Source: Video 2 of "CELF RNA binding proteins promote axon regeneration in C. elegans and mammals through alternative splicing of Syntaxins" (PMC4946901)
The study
The authors cut single axons with a laser in living C. elegans and follow what the injured axons do afterwards, in wild type and in mutants. UNC-75 is a CELF family RNA binding protein found in neuronal nuclei; the study asks what it does after axon injury.

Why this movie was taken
It shows the tip of an injured axon of PLM, a touch sensory neuron, in an unc-75(e950) mutant (a deletion removing exons 1-5 and upstream sequence, used as a null). It is the counterpart of a wild-type movie over the same time window. Single panel, confocal (Zeiss LSM710), worm immobilised with agarose beads. Green is the labelled neuron; the marker is not stated for this movie, but elsewhere the paper labels PLM with GFP from the mec-7 promoter. The printed clock is time after the cut, 14h00m to 14h59m; 60 frames, so about 1 min apart. A white scale bar is present, but its length is not given. Orientation is not stated for the movie; in the paper's still images of PLM, anterior is left and dorsal up.

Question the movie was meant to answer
How do the shape and position of the injured axon's tip behave over this hour in an animal lacking UNC-75?

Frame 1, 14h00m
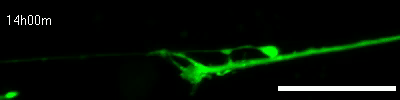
PLM is a touch receptor neuron whose cell body lies in the tail and whose single long axon runs forward along the body wall, packed with microtubules that carry cargo from the soma. After laser cutting, such axons generally seal, rebuild a growth cone from actin and newly invading microtubules, and extend over the following day; the severed distal piece can persist or be rejoined. UNC-75 acts in the nucleus, where CELF proteins control RNA splicing, so its loss should reach the tip only indirectly, through the proteins the neuron makes. The movie asks whether a tip lacking UNC-75 can still remodel and advance.

At 14 h the proximal axon, probably the thick shaft entering from the posterior if the usual orientation holds, is intact and well filled with marker. It ends in a broad, ragged tip with short spikes, so this axon has formed a growth-cone-like ending rather than a smooth stump. Fine processes link the tip to a thin strand that runs forward and also back to a rounded, marker-rich swelling beside the shaft. That swelling could be the end of the severed distal axon or a stalled branch of the regrowing one. One frame cannot show whether the tip is advancing, or whether the contacts are fusions.

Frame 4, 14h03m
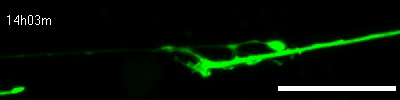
The mutant tip is actively remodelling its edge but not advancing. Over three minutes the broad, thin sheet at the tip shrinks into a compact core with small lobes. The ventral-pointing spike is gone by 14h01m, and a fine forward-pointing one is present at 14h02m and gone a minute later. Changes this fast fit actin assembly and withdrawal at the membrane, so this neuron probably keeps working protrusion machinery without UNC-75. The tip's core keeps its place relative to the strand and the rounded swelling; the shared shift is the worm drifting.

The lower of the two processes linking tip and strand loses visible continuity by 14h02m, while the upper one persists. That suggests the lower link was a labile contact rather than a stable fusion, although a move out of focus is possible. Fine protrusions and a changing ruffle also appear along the shaft behind the tip, so protrusive activity is not confined to the front.

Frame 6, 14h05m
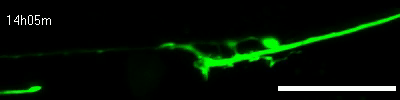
The mutant tip keeps swapping one protrusion for another without gaining ground. The fine forward process seen at 14h03m is gone a minute later, replaced by a small triangular sheet. By 14h05m that sheet has shrunk to a rounded lobe while a ventral spike lengthens. This probably reflects local actin assembly that is not stabilised, perhaps because microtubules do not follow it, though no microtubule marker is shown.

The shaft behind the tip is equally active: a short ventral twig lengthens over both minutes into a lobe with a thin backward-trailing filament, so some protrusion points away from forward regrowth. The upper link to the strand persists.

The blunt process ahead moves closer, but beads on the strand shift the same way and the shaft tilts, so the body is probably bending rather than the gap being bridged by growth. Correcting my first note, that process is a better candidate for the severed distal axon than the rounded swelling.

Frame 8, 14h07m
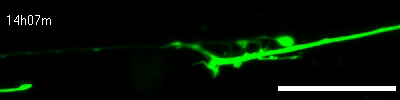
The mutant axon keeps redistributing its protrusions along the injured end without moving the end forward. At the tip, the ventral spike persists but shortens, and a new fine forward process appears at 14h07m. The core stays in place relative to the strand junction.

Behind it, a ventral bump swells into a lobe by 14h06m and is still there a minute later. Fine processes sprout dorsally from the shaft into the space below the strand and fan out by 14h07m, probably filopodia exploring nearby membrane. The ventral twig loses its angular lobe and straightens alongside the shaft, still pointing toward the cell body. Its far end does not extend past the swelling's earlier reach, but it now holds bright beads, so cytoplasm has probably moved along it rather than new length being added.

The gap to the probable severed distal axon narrows, then widens, with the strand's beads moving likewise. This reversal strengthens the body-bending explanation over bridging growth.

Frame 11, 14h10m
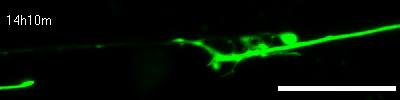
The mutant axon keeps shifting protrusion between sites, and now builds more behind the tip than at it. At the tip, the forward process breaks up into short spikes. One long filament reaches forward and ventrally at 14h09m but is gone a minute later, leaving a compact, short-lobed end that has not advanced toward the strand junction. The ventral lobe behind it thins, puts out a filament, pulls back, then extends a long, kinked process by 14h10m. Such extension and loss within a minute fits filopodia whose actin core is not consolidated.

Dorsally, the fine processes give way to a faint sheet at 14h09m, then a bright lobe on the shaft, so membrane and cytoplasm are probably gathering there. The backward twig shortens into separate beads, then is smooth and full length again by 14h10m. This reversal argues against degeneration and suggests cytoplasm moving within it, or brief loss of focus.

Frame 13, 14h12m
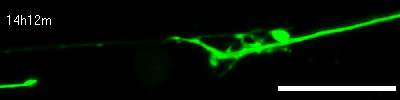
The mutant axon keeps remodelling around a tip that holds its place. At the end itself, the small side spike is withdrawn by 14h11m and the ventral lobe rounds up, with no forward process replacing it. The ventral process behind it straightens but persists for all three frames, so it outlasts most earlier filopodia, though it does not lengthen. A small dorsal bud appears on the shaft at 14h11m and becomes a short spike a minute later, probably another actin-driven probe.

The backward twig breaks into beads again, yet its far end stays just behind the swelling. Cytoplasm is therefore probably redistributing within it, possibly toward the lump near its base at 14h11m, rather than the whole twig retracting. The swelling now trails a faint filament backward.

At 14h12m the whole injured end shifts forward and the shaft tilts, but the tip keeps its spacing from the strand junction. The worm's body has probably contracted or bent; this is not axon growth.

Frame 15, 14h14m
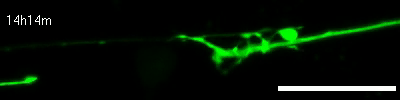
The mutant axon again rearranges protrusions around a stationary core, with the clearest changes below the tip and behind it. The ventral lobe sends a thin process down toward the end of the ventral process, and by 14h14m the two outline a triangle. They may be the edges of one thin lamella, or two filopodia touching; the marker cannot separate these. The dorsal spike lengthens and curves at 14h13m, then shrinks to a bump, another probe that was not stabilised.

Farther back, the twig's near part gathers into a lump under the shaft at 14h13m and is gone a minute later. In its place, the dorsal lobe that has sat on this part of the shaft since 14h10m becomes a compact, bright node spanning the shaft. The lump has probably merged into it, leaving a short piece of twig beneath the swelling. This weakens my view that the twig was only redistributing cytoplasm: part of it now seems to be withdrawing.

The probable severed distal axon swings closer and returns, so body movement still explains the changing gap. The tip keeps its spacing from the strand junction.

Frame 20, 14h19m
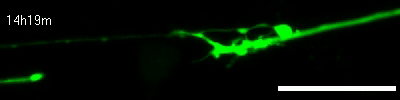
The mutant axon gathers its scattered protrusions back into a thick terminal segment, still without advancing. The shaft node is still compact at 14h16m and spreads backward from 14h17m, when a rounded ventral loop also forms briefly just ahead of it. By 14h19m, marker-rich cytoplasm fills a broad, continuous segment from the tip nearly to the swelling, as the triangle below the tip and most fine dorsal links collapse. The axon has probably reabsorbed these processes as their actin disassembled, though brightness alone cannot rule out extra cytoplasm delivered along the shaft. An arched process between the swelling and the strand persists and becomes clearer.

The backward twig sends out a thin filament from 14h15m, reaches well past the swelling by 14h17m, then is largely gone within the last minute. So the withdrawal I described at 14h14m was not final: this branch can regrow, but its new length is not stabilised.

By 14h19m the tip has a fine forward-ventral filament, probably another filopodial probe. Its core keeps its spacing from the strand junction.

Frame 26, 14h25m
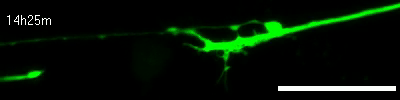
The mutant axon now directs its most persistent outgrowth sideways rather than forward. From the broad segment just behind the tip, a ventral process swings from forward-slanting at 14h21m to nearly straight down a minute later. It then branches, thickens with two prongs at 14h24m, and by 14h25m is longer, with a small node and a forked end. Lasting several minutes and filling with cytoplasm, it is better supported than most earlier filopodia; microtubules may have entered it, but the marker cannot show that.

At the tip, the curved forward filament reaches farthest around 14h20m, about level with the strand junction, then withdraws to short spurs by 14h23m before another fine process appears. A dorsal probe beneath the arch emerges at 14h21m, splits into two arms, then shrinks to a stub. The link between mid-shaft and strand bead becomes clearer and persists.

The terminal segment stays thick and the backward twig does not regrow. The core still keeps its spacing from the strand junction, so protrusion continues without net advance.

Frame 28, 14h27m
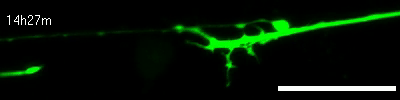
The mutant axon adds a second sideways outgrowth while its end still gains no ground. Behind the established ventral process, a small nub shoots out a long, thin filament by 14h26m. A minute later the filament has shortened into a thick, marker-rich lobe with a faint trailing tip that now slants backward. This fits a filopodium that extends quickly, then partly withdraws as membrane and cytoplasm gather at its base.

The older ventral process loses its fork and lengthens into a tapered spike, then returns to about its earlier length with a node and side prongs. It persists, but its gain was not held, so my suggestion that microtubules had entered it gets no added support.

The dorsal stub beneath the arch regrows into a curved, forward-leaning process, while the mid-shaft link to the strand fades. The fine forward process thickens and shortens, then thins out again. The core keeps its spacing from the strand junction.

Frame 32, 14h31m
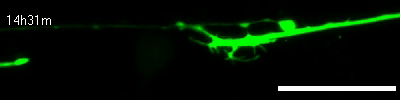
The mutant axon takes back most of its sideways growth and redirects the remainder toward the cell body, so the longest outgrowth again goes unconsolidated. The main ventral process loses its thin end by 14h28m and shortens to a small fork by 14h29m. A branch then turns backward from its end and, by 14h31m, curves beneath the shaft as a longer, thin filament. The stem survives while its distal part is rebuilt within minutes, fitting a supported base with labile, probably actin-based, extensions.

The second ventral lobe thins and is mostly reabsorbed, leaving fine filaments. Beneath the arch, the dorsal process withdraws, while the mid-shaft link to the strand bead reappears. Fine spikes also sprout from the shaft behind the swelling from 14h28m, so protrusive activity extends farther from the injured end.

The tip forms short ventral spikes, but its core keeps its spacing from the strand junction. The probable severed distal axon moves away along with the strand's beads, again consistent with body movement.

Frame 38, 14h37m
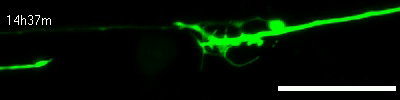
The mutant axon rebuilds the far end of its sideways branch, again spending growth on a process that points back toward the cell body. The backward filament shortens at 14h32m, while the same stem briefly sends a second filament forward. A shorter backward filament is still there as the stem gathers into a compact node at 14h33m to 14h34m. It lengthens from 14h36m and by 14h37m forms a long backward hook. A conserved base with a changing distal part fits filopodial actin turning over on a supported stem. Another ventral filament farther back extends at 14h32m, ends in a small bulb a minute later and is gone by 14h34m.

The tip probes too: short ventral spikes give way to a longer filament at 14h35m, which becomes a short, lobed process, then a long ventral filament again by 14h37m. Dorsally, single spikes become several fine links toward the strand, while lobes gather under the shaft behind them, probably from withdrawn protrusions.

In the last minute the probable severed distal axon and injured end come together abruptly. The strand's beads and swelling shift too, so body contraction probably explains this and the slightly reduced tip-to-junction spacing, rather than growth. The upper link brightens by nearly half in the same minute, so cytoplasm may be entering it, although the shortening of the tissue could contribute. The distal end's new fine point has yet to prove lasting.

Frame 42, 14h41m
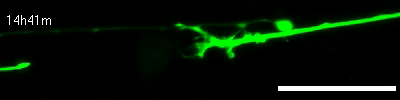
The mutant axon withdraws its backward hook and turns its fine outgrowth at the tip forward, but the core still gains no ground. The hook shortens every minute, becoming a kinked, thicker process by 14h40m and a stub with a terminal node at 14h41m, so marker-filled cytoplasm probably gathers in the stem as the distal actin disassembles. This again fits a supported base with a labile end.

The tip's straight ventral filament bends forward from 14h38m and curls beside a second fine process by 14h39m. It then shortens and thickens, leaving a stout ventral lobe and a faint forward arc reaching about level with the strand junction. Several fine dorsal links disappear, and the lobe under the shaft rounds up before flattening by 14h40m, probably by reabsorption.

The distal axon's fine point is gone by 14h40m, so it did not last. Its blunt end swings away, but only back to the spacing from the strand's beads that it had before the contraction, while the swelling and strand junction separate slightly. The body has probably relaxed, and the distal axon shows no net retraction.

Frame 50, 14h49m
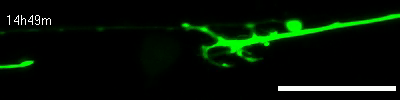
The mutant axon now turns even its foremost outgrowth back toward the cell body, so the injured end loses forward reach. The tip's forward loop at 14h42m gives way to finger-like spikes by 14h44m, then a thin fan at 14h45m. This is the most growth-cone-like ending for some time, probably a sheet of branched actin. It narrows within a minute and is gone by 14h48m, replaced by a ventral process with a backward-curving filament. By 14h49m that hook carries a marker-rich bead, probably cytoplasm collecting in it.

Behind it, the ventral stub regrows from the same place on the shaft, sending out a fine filament at 14h42m that is already a long backward hook by 14h44m. The hook reaches nearly beneath the swelling by 14h46m, holds there until 14h48m, then shortens within a minute. This second cycle of hook growth and loss again fits a lasting outgrowth site with a labile end. Beneath the shaft farther back, a small round bead appears at 14h45m and is still there at 14h49m, so it outlasts the hook; it may be a bud on a short neck.

The core and upper link keep their spacing from the strand junction, so the axon can spread a lamella but does not consolidate it into advance.

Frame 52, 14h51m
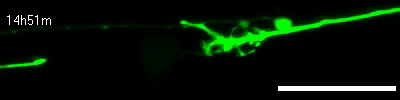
The mutant axon withdraws the hook at its tip and puts a faint forward probe in its place, so the direction of outgrowth changes again without any advance. The hook loses its beaded distal part by 14h50m and collapses into a short, thick lobe a minute later. The marker-rich bead therefore did not become a stable extension; its contents were probably drawn back as the hook's actin disassembled.

The ventral process behind it broadens into a small sheet with a fine backward filament at 14h50m, then thins to a slender stem ending in a node. Even its base narrows, which weakens my view that this stem is durable. Dorsally, a curved process arches from the shaft to the strand bead by 14h51m, probably another filopodial contact.

In the last minute the swelling, shaft and probable severed distal axon all converge on the strand junction. Body contraction explains this better than growth, since the upper link and core barely move relative to that junction.

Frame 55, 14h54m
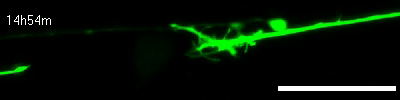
The mutant axon replaces its collapsed tip lobe with fine, short-lived filaments and a faint fan, again without moving its core forward. By 14h52m the lobe has thinned to a forked spur: one filament reaches forward almost level with the strand junction, while another curves backward. The forward filament is withdrawn a minute later, as the backward one lengthens into an arc beneath the core. That arc has shortened by 14h54m, and faint overlapping processes now spread at the front, probably filopodia or the edges of a thin lamella.

Behind the tip, the slender ventral stem and its node are lost, leaving a stout lobe where the stem had stood and a short spike behind it. The stem was therefore labile too; what lasts is the outgrowth site on the shaft, perhaps because the membrane or cytoskeleton there stays primed for protrusion. Dorsally, the curved process straightens toward the strand bead, and a new spike grows on the shaft behind the swelling.

The probable severed distal axon swings away together with the strand's beads, again fitting body relaxation.

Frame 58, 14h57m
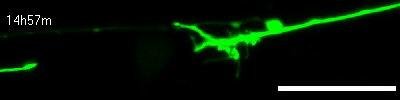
The mutant axon briefly gathers its frontal probes into one forward arm, then loses that gain within a minute. At 14h55m the faint fan resolves into processes reaching forward, with a long filament below. By 14h56m a single tapered, marker-filled arm extends almost level with the strand junction, but by 14h57m it is a shorter, blunt arm with a thin filament turned dorsally. Filling with cytoplasm therefore did not make the extension last, perhaps because microtubules failed to support it.

The ventral lobe sends out a thin process ending in a node, which shortens and thickens by 14h56m; a straight ventral spike and a faint forward filament then emerge. This fits the same cycle of filopodial extension, collapse and renewed growth. The spike behind the swelling is also withdrawn by 14h57m.

The core and upper link still hold near the strand junction. The probable severed distal axon approaches along with the strand's beads, again fitting body movement.

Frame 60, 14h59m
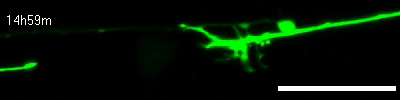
The mutant axon ends the hour as it spent it, building side branches while its front stays put. The forward arm loses its dorsal filament by 14h58m and ends as a short point. Below the core, the ventral lobe broadens around a small gap, then cytoplasm fills the base of the straight spike, making a thick process with a backward-turned foot. The thin process behind it lengthens and branches, also backward, while a dorsal process reaches the strand. Under the shaft, where a round bead has hung since 14h45m, two small round beads now stand out. They are probably buds or remnants of collapsed protrusions; whether they remain attached is unclear.

The swelling, strand junction and core shift backward, the swelling most, so body stretch explains this better than retraction. One part of the axon did consolidate: the upper link is about 1.4 times as bright as in the half hour before 14h37m, so it probably holds more cytoplasm, although its end at the strand junction has not moved along the strand. Over this hour, then, an axon lacking UNC-75 keeps lively, probably actin-driven protrusion but does not turn it into forward extension. The defect may lie in stabilising growth, perhaps through microtubules, but one animal cannot establish that.

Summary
PLM has to rebuild its cut axon from the stump, using actin to push out membrane and microtubules to support lasting growth; in PLM, persistent microtubule growth after a cut accompanies formation of a working growth cone [PMC4892358]. At 14h00m this unc-75 mutant axon ends in a broad, growth-cone-like sheet. The sheet collapses by 14h03m, so the leading edge drops back, by about a tenth of the scale bar at 14h12m. The thick core behind it does not retreat: it stays about a quarter of a scale bar behind the strand junction all hour. Protrusions keep forming at the tip, on its ventral side and along the shaft, usually lasting one to several minutes.

A thick terminal segment forms by 14h19m, then a branching ventral process by 14h25m. From the same site, backward branches extend and collapse repeatedly (14h31m, 14h37m, 14h44m to 14h48m); the stem itself is lost by 14h54m, but new processes regrow there. A frontal fan at 14h45m and a forward arm at 14h56m do not last. The upper link to the strand is the exception: it brightens at 14h37m and by 14h51m to 14h59m is about 1.4 times as bright as at 14h20m to 14h35m, so it has probably filled, although a change of focus could contribute. The probable severed distal axon moves back and forth with the body and shows no net retraction.

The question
Without UNC-75, the injured tip stays highly dynamic but makes no net advance over this hour. Its shape changes from a broad sheet (14h00m) to a compact, branched end (14h10m), then cycles through ventral branches (14h27m), backward hooks (14h49m) and a mixed form (14h59m). Its core and the strand junction each end within a few hundredths of a scale bar of where they began, and the foremost edge at 14h59m is about where the sheet's edge was at 14h00m. In the wild-type counterpart over the same hour, the leading end advances by roughly half a scale bar of the same drawn length, while also sprouting and losing side branches. The contrast therefore lies in net extension, not in whether the tip can protrude. It is still one animal of each genotype, with scale bars of unstated length, so it fits a need for UNC-75 without proving it. Actin and microtubule roles are inferred.

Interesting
1. Many longer processes curve toward the cell body (14h31m, 14h37m, 14h49m). Some wild-type side branches also slant backward while the main tip advances, so direction alone is probably not the defect; the repeated, unconsolidated hooks may be. The axon may misread cues, or meet an obstacle. I am confident of the direction here, but not that it is specific to the mutant. Score process angles and lifetimes in many wild-type and mutant axons, with plus-end markers such as EBP-2 to test microtubule entry.

2. The upper link joins the core to the beaded strand throughout and brightens, while the lower link is lost early. The strand may be an earlier thin regrowth of PLM, a severed fragment or a neighbouring process; a similarly faint, thin line runs past the regrowing axon in the wild-type movie, which favours a neighbour. If the upper link is the consolidating branch, its blunt end at the junction, not the ragged tip, is the true front, and it too is stalled. Confidence is low. Photoconvert a marker in the PLM soma and see whether it enters the link and the strand, and image from the time of cutting.

3. A small round bead hangs beneath the shaft from 14h45m, and two are distinct there at 14h59m. Fainter specks with no visible attachment lie below the shaft between 14h28m and 14h45m. They could be buds, pinched-off membrane or remnants held by unseen threads. Confidence is low. Use a membrane marker, faster z-stacks and bleaching of the shaft to test continuity.

